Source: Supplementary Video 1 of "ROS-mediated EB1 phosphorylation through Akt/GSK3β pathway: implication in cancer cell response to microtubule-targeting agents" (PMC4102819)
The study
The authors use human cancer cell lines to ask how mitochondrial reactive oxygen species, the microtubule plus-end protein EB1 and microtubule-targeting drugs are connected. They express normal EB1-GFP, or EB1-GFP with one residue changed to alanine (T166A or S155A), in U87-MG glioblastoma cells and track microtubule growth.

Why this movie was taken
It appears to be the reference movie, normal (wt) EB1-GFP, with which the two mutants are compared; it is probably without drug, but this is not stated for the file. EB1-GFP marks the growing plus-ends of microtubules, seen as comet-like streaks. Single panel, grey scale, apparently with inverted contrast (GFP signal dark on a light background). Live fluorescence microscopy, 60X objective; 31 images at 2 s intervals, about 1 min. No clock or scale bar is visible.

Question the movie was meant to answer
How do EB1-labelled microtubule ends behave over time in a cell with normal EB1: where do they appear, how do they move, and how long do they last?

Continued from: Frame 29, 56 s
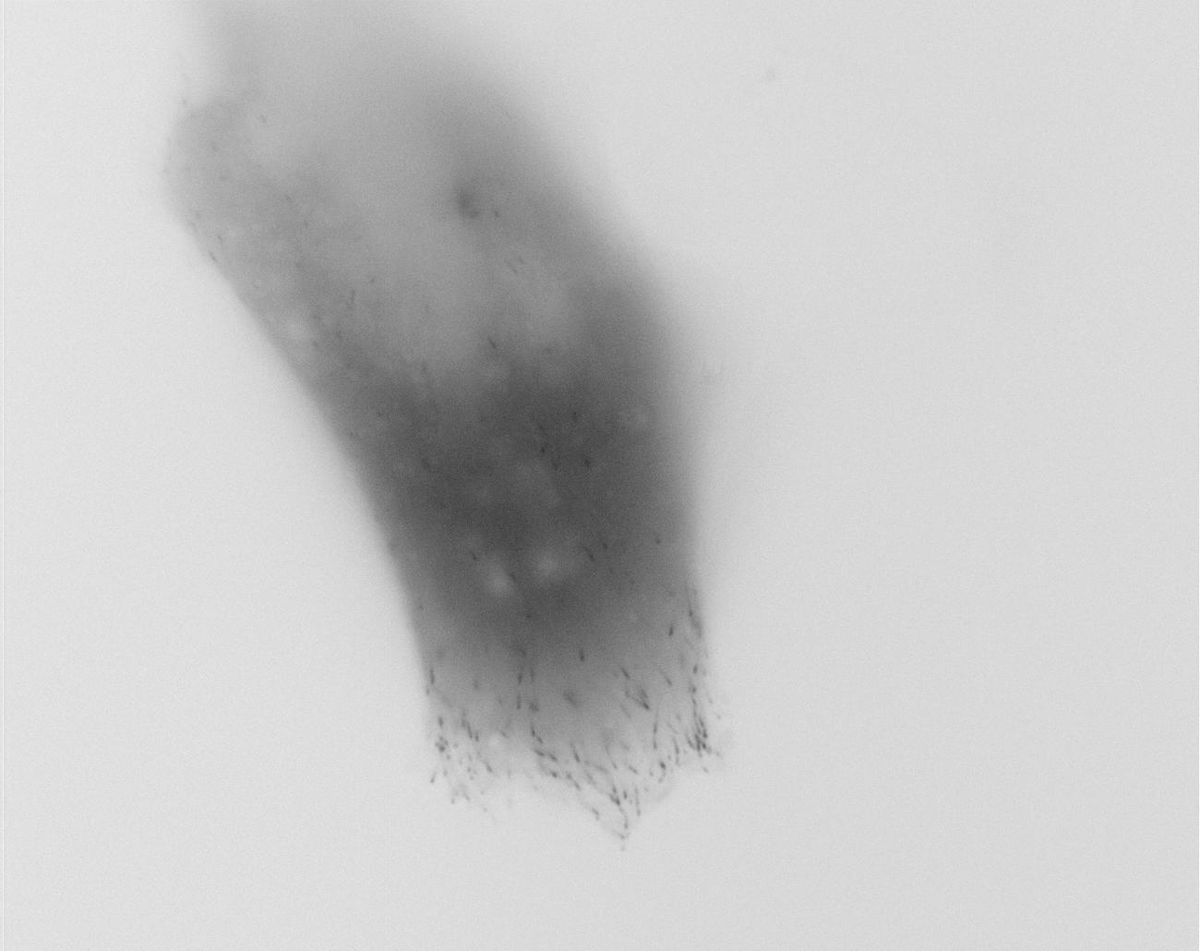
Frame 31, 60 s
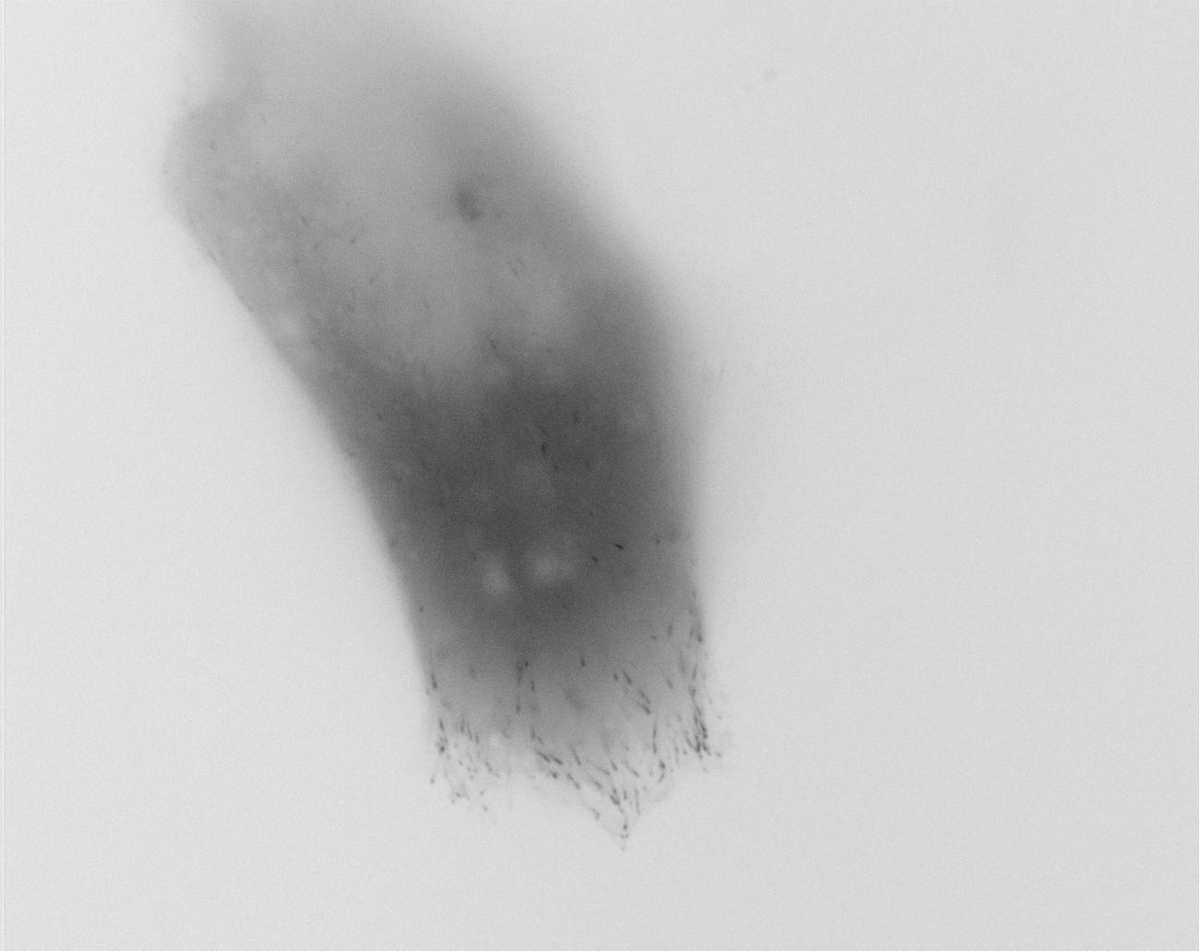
Growth continues at some plus ends while neighbouring ends lose their EB1 caps, so turnover persists to the last image. Beside the vesicle-like areas, weak EB1 signal condenses into a dense comet by 58 s and shifts toward the flank, mostly across the cell's long axis, before slowing; its neighbour inches outward. Deeper in, one of the recent replacements lengthens almost in place, while another fades within 4 s, so that one was short-lived or left focus. The slow grower at the start of the thin zone creeps on as it weakens, and a comet strengthens at the rear of the file, again compatible with a shared track.

Beside the putative centrosome the small spot and the two ends farther along dim but are still detectable. Ends have moved away from that region through much of the minute, which makes it a likely organising centre, although no nucleation event is resolved. The ragged edge stays crowded and fixed. Over this minute, ends in the body and thin zone grow mostly toward that edge, while those in the lobe at the other end grow mostly the opposite way. Growth is often interrupted within seconds, sometimes resumes, and is balanced by replacement; without drug or mutant data here, none of this can be assigned to a specific EB1 residue.

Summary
Microtubules in this U87-MG cell grow by adding GTP-tubulin at their plus ends, and EB1-GFP marks only the young lattice there (as for EB proteins in vitro, PMC7018511), so each comet reports an end that is growing. By 8 s, comets advancing dense head first show that most ends in the thick body face the ragged edge, while those in the thin lobe at the other end mostly grow the opposite way. A dense patch between them, with a small fan of comets leaving it early and a few faint ends still creeping away late, is probably the centrosome. Individual growth is often interrupted: one comet fades by 6 s, another stalls and is gone by 14 s, and a steadier grower breaks up by 40 s. Interruption is not always final: a grower that dims at 32 s recovers by 38 s and can be followed to about 58 s, and a flank comet that fades by 38–40 s reappears just ahead on the same line by 44 s. Fading fits slowing, pausing or shrinkage as GTP hydrolysis removes EB1 sites, although leaving focus is possible. The edge stays crowded without protruding to 60 s, whereas distinct comets in the thick body become fewer and fainter.

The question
The movie answers it partly. Comets appear throughout the body, near the probable centrosome and most densely at the ragged edge. In the body and thin zone, 178 of 190 clearly moving tracks head for that edge; in the opposite lobe, 25 of 32 head away from it. Oblique exceptions occur at 32 s and 58–60 s. Comets move at similar speed in the body and thin zone, but about a third as fast at the edge. Distinct body comets that both appear and vanish within the movie last about 16 s (middle half 10–22 s); one is followed for about 50 s. These are visibility times, because focus, fading signal and haze can end a track, and crossing ends can be joined into one. Crowding makes lifetimes at the edge unreliable, and without a scale bar speed cannot be given in real units. This one cell, of inferred identity, cannot show how the mutants differ.

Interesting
First, growing ends crowd and slow at an edge that does not advance, converging on its tip. CLASPs attach microtubules to the cortex and promote local rescue in other cells (PMC6373834), and something similar could hold ends here, but thinness also makes comets easier to see. The crowding and slowing are seen, their cause is not. Imaging EB1 with labelled tubulin in TIRF, with and without depletion of CLASP or ACF7, would test this.

Second, comets line up in file in the thin zone from 32 s to 60 s, with new ones strengthening at the rear, and from a common start they spread onto two diverging paths. Several microtubules may share a bundle that splits, or successive ends may follow the same path; I am moderately confident of a common track near the start. Super-resolution or electron microscopy of the same cell could resolve it.

Third, the decline of distinct comets in the thick body is probably mostly signal loss. Comet contrast falls by about half there and by nearly a third in the thin zone, and the two companion movies also lose about a third or more. Counted against the falling contrast, comets in the body do not decrease. Bleaching, with some defocus, is the likeliest cause. Light-induced oxidative stress remains possible, since fly neurons lacking superoxide dismutase have shorter EB1 comets (PMC12539546), but my confidence is low. Z-stacks, lower light doses and an antioxidant control would separate these.

